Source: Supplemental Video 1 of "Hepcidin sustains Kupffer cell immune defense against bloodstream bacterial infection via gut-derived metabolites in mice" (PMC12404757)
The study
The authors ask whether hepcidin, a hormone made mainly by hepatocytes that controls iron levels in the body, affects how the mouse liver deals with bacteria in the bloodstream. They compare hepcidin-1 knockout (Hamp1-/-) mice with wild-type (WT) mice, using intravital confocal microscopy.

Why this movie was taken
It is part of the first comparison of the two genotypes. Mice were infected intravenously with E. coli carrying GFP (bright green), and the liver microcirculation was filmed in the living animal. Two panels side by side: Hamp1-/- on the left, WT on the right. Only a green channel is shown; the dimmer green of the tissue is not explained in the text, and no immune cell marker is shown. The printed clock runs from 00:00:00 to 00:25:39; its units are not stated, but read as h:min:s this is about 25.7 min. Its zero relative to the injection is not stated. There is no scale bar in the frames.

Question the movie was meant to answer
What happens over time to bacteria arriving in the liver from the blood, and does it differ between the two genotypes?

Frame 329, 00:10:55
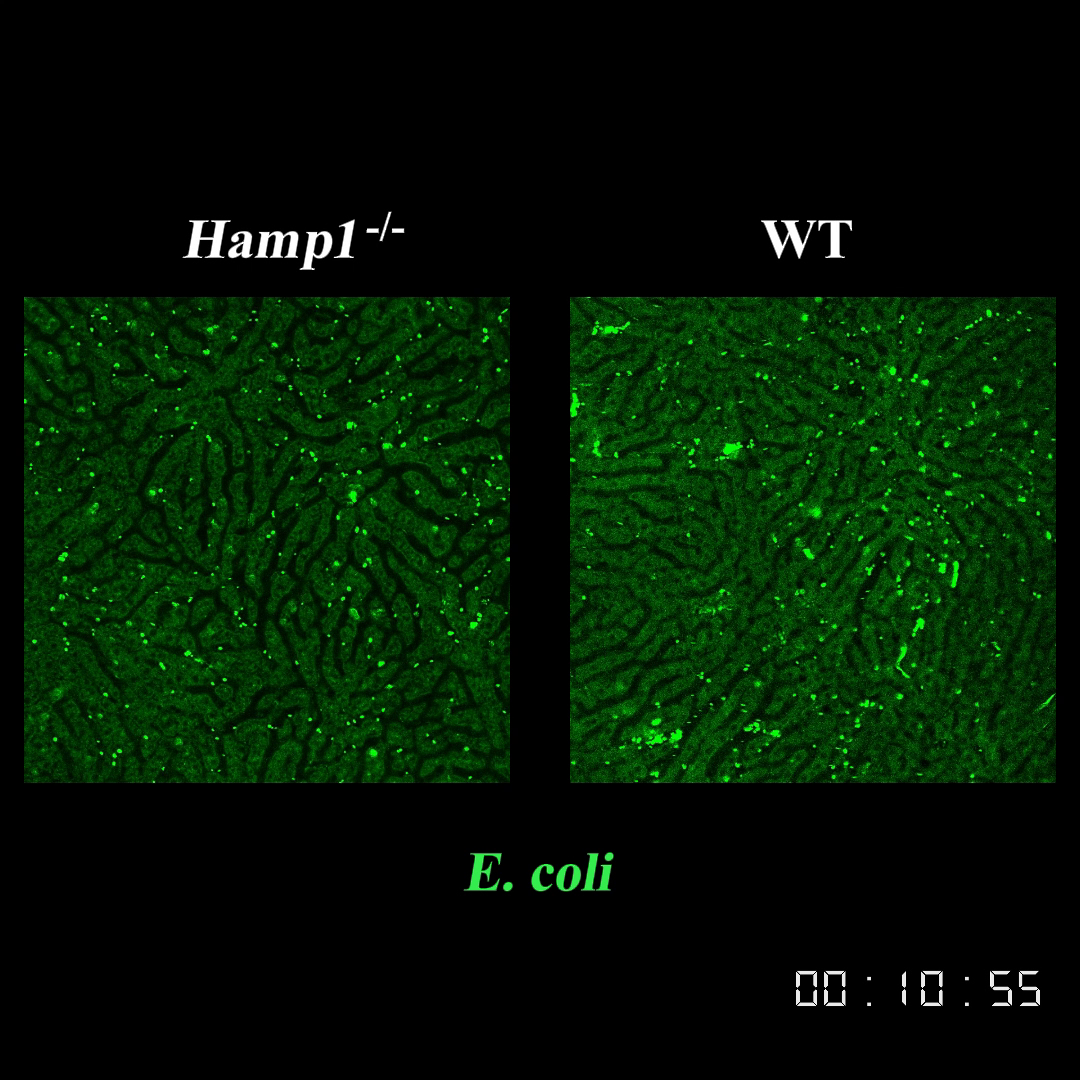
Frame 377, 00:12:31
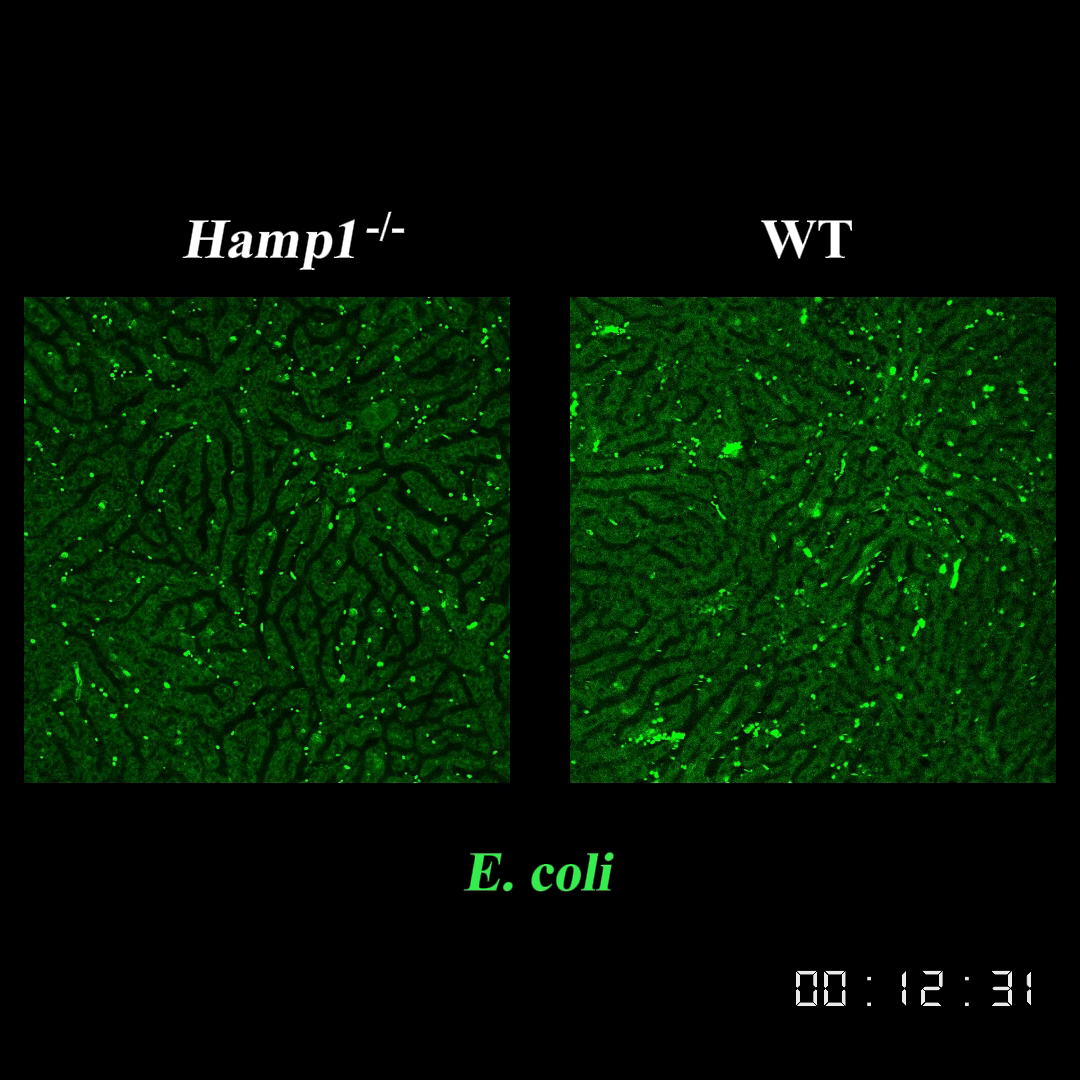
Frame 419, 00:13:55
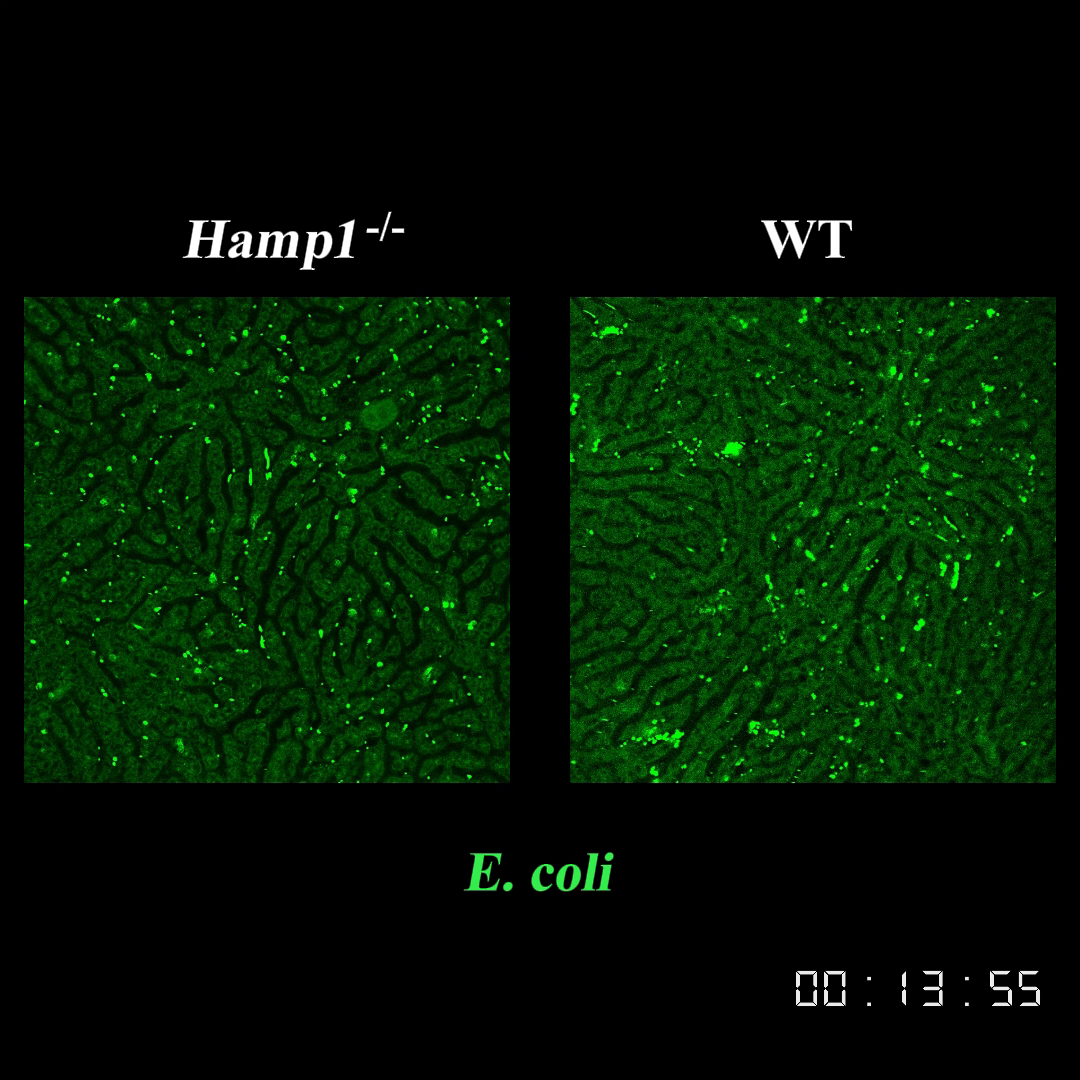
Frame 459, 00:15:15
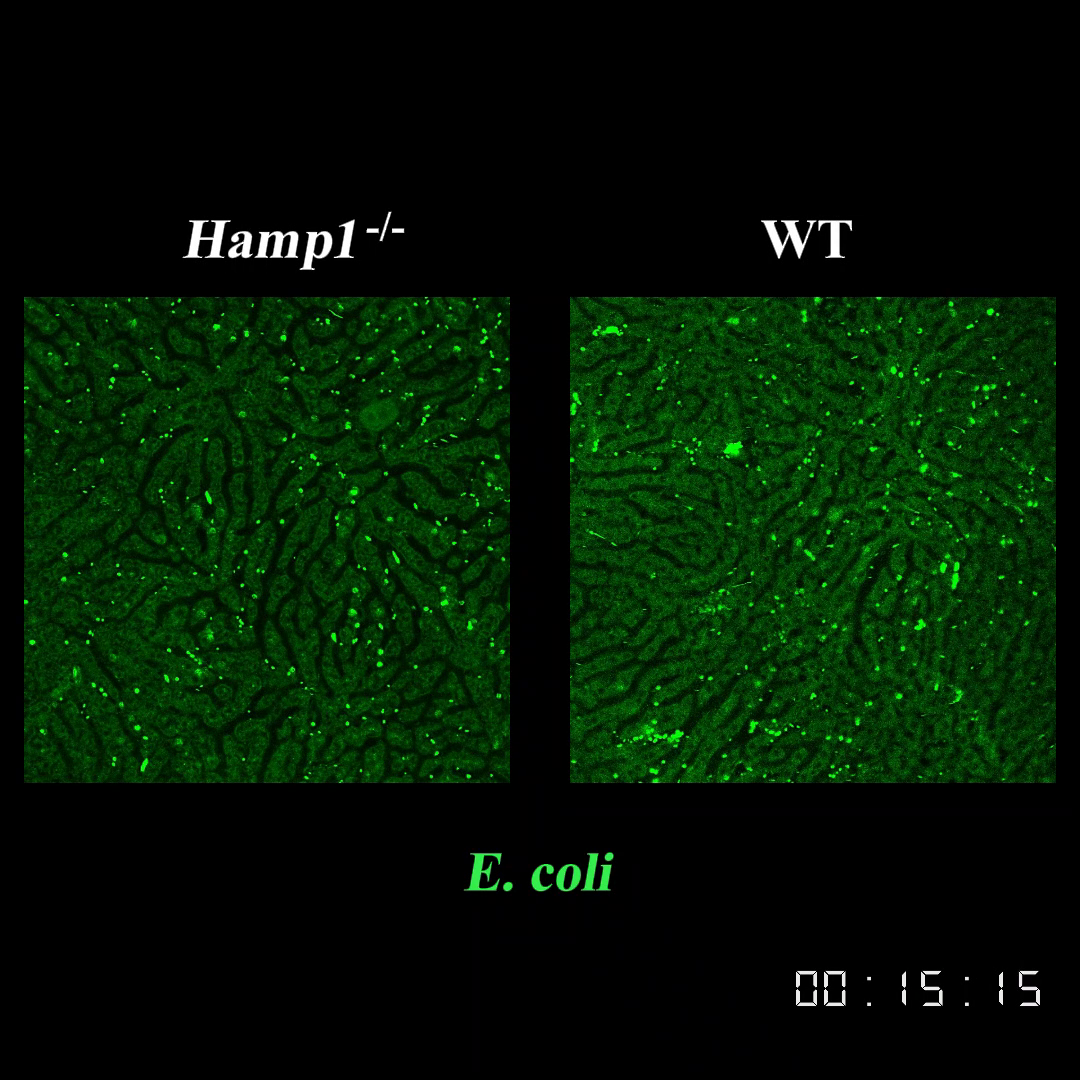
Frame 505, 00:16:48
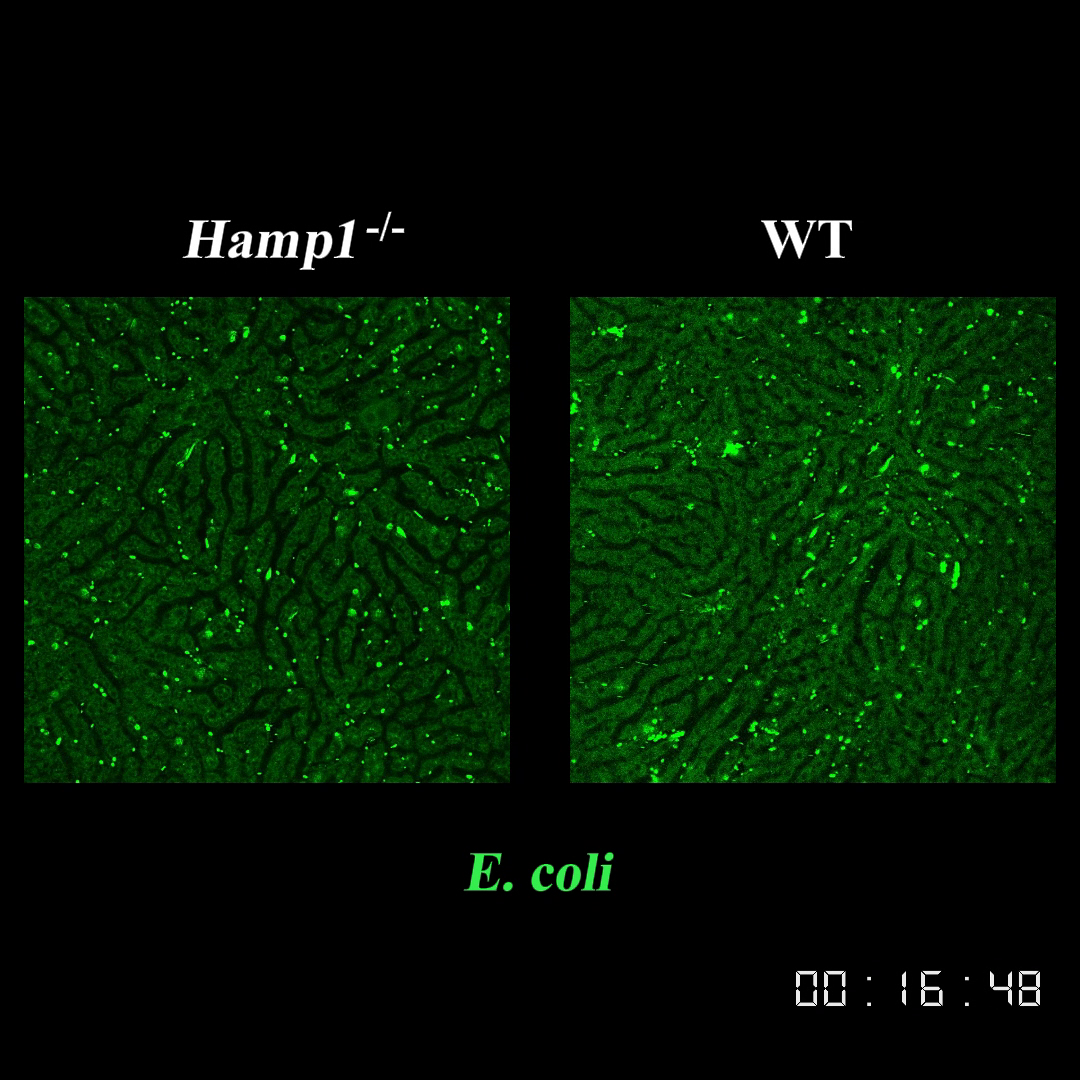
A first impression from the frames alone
A single hepatocyte brightens, dims, then loses the outlines of both nuclei. Seen: one hepatocyte starts to stand out near frame 329, is clearly brighter than its neighbours around frames 377-441, then dims. Per the notes, its two dark nuclei fill in over about 90 s after frame 672, leaving a smooth oval, while the cells around it do not change this way. Known: oxidized flavins raise green autofluorescence, and loss of nuclear contrast can accompany membrane failure. Inference: this could be metabolic collapse followed by death of one cell, in an iron-loaded liver where iron-driven oxidative death is conceivable. Nothing links it to bacteria. Drift to another plane, light damage and anaesthesia remain possible.

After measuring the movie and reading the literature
One liver cell lights up, then probably dies
In one recording of a hepcidin-deficient mouse infected with bacteria, a single liver cell nearly doubles its green glow while its blue glow starts to fall, fades, and then within about 80 seconds loses both nuclei to a smooth blank oval, which looks like cell death although no death dye was used.

This is one cell in one recording, with no death dye, z-stack or uninfected control, so death is inferred and its cause is unknown.

A binucleate hepatocyte in the Hamp1-/- panel does what the first reader described. Its cytoplasm rises from 49 grey levels at 8 min to 91 at 14 min and returns to 53 by 20 min, while the panel median only drifts down. No other bacteria-free tissue in either panel is as bright at the peak. Between frames 681 and 721, about 80 s, both nuclei fill in, the nucleus/cytoplasm ratio going from 0.75 to 1.00. Of 190 Hamp1-/- and 355 WT nuclei, only this cell's two change more than +0.15 without bacteria lying on them. The cell ends smoother than any other bacteria-free spot.

Focus drift is the obvious objection. The panel changes slowly, and the nuclei were not visible before about 7 min, so the cell may partly have moved into plane early on. Drift does not explain the end: during filling the surrounding ring correlates 0.91 with itself and the cell only 0.39.

Video 2's Hamp1-/- panel turned out to be the same recording with a blue channel. There the cell falls from 49 to 15, against 45 to 38 for the panel. Rising green with falling blue suits oxidised flavins and lost NAD(P)H, but the two move oppositely only from about 9.5 to 14 min, most blue is lost afterwards while green falls too, and the fluorophores are unverified.

One neighbour does change, contrary to the first reader: a touching hepatocyte fades in both channels from the first minute, 49 to 24 in green. A Kupffer cell between the two shrinks from 265 to 66 pixels, and bacteria are dense nearby at 4-10 min. Yet the neighbour fades before the bacterial peak, bacteria are ordinary or sparse at 12-20 min, and stained Kupffer area falls across the field. I do not claim a link.

Lytic death after metabolic collapse is the best reading (~70%). Light or handling damage is a serious candidate cause; iron-driven death is a guess. There is no independent repeat: Video 1 WT lacks such a cell, Video 2 WT was not cleared, and Videos 3, 6 and 10 cannot test it. Genotype cannot be blamed.

The passages, legends and Figures 1 and 2 do not mention the event. The nearest opened paper, PMC3950152, shows single-cell depolarisation with blue loss after ethanol, largely reversible. What remains new is one continuous sequence through nuclear filling in an infected liver: a new case of a known kind.

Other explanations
(1) Focal drift only, ~8%. For: slow decorrelation, nuclei absent before ~7 min. Against: nuclei fixed within ~1 px through 13-22 min while brightness halves; ring stays at 0.91 during filling. Drift plus real brightening is possible for the first minutes.
(2) Reversible depolarisation without death, ~17%. For: published single-hepatocyte all-or-nothing behaviour with low NAD(P)H; opposite colour change is brief. Against: loss of nuclear contrast and texture with no recovery by the end of the film, which is only 2 min later.
(3) Light or handling damage as the cause, ~40% (compatible with real death). For: repeated scanning of an exteriorised lobe, no uninfected control. Against: only 2 touching cells affected.
(4) Entry of GFP or dye from plasma. First rise: unlikely, nuclei stay dark and sinusoids are darker. Second small rise: not excluded.
(5) Kupffer/bacteria-related or ischaemic injury, ~15%. For: a Kupffer cell lies between the two cells and shrinks 265 to 66 px (56 windows: median 0.85, 5th percentile 0.52); bacteria within 30 px at the 95-98th percentile at 4-10 min. Against: bacterial signal is ordinary at 12 min (58th) and low at 14-20 (23-32nd); the neighbour fades from the start, before the bacterial peak; stained Kupffer area falls field-wide (23385 to 17633 px) and another nearby one shrinks too (219 to 123); chosen afterwards.
(6) Saturation, splicing, display scaling: rejected; values are below saturation and neighbours do not jump.

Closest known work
PMC3950152 (opened, passages): intravital mouse liver after ethanol, all-or-nothing mitochondrial depolarisation in single hepatocytes with reduced blue NAD(P)H, neighbours often opposite, few PI-positive cells. Same: single-cell threshold and blue loss in living liver. Differs: ethanol, largely reversible, probe-labelled snapshots, no infection. Left as new: one continuous record of green rise, blue loss, then nuclear filling within 80 s, in an infected liver. Abstracts only, not opened: PMC3390051 (depolarisation and necrosis after haemorrhage), PMC4389265 (S. aureus, Kupffer capture, enzyme rise, focal ischaemic areas), PMC6115735 (paracetamol necrosis in vivo). Six searches, so absence in print is weakly established.

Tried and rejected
First crop missed the cell. Search for other brightening cells in both Video 1 panels: this cell ranked first; the other hits displayed looked like bacteria or passing structures, not hepatocytes. Lasting bacterial build-up or swarming on the dying cell: not supported, 74th percentile at 23 min, 61st at 24 min. Automatic green search in Video 2 failed its own positive control; the blue search passed it; both gave noise in Videos 6 and 10. Largest nuclear-ratio outliers elsewhere (+0.63, WT +0.75) sit under bright bacteria. A third, weaker blue-loss site exists in the same Hamp1-/- field (0.53 at 443,139 in Video 2) and was not followed up. The Video 1 WT panel was not found in Video 2 (correlation below 0.08).

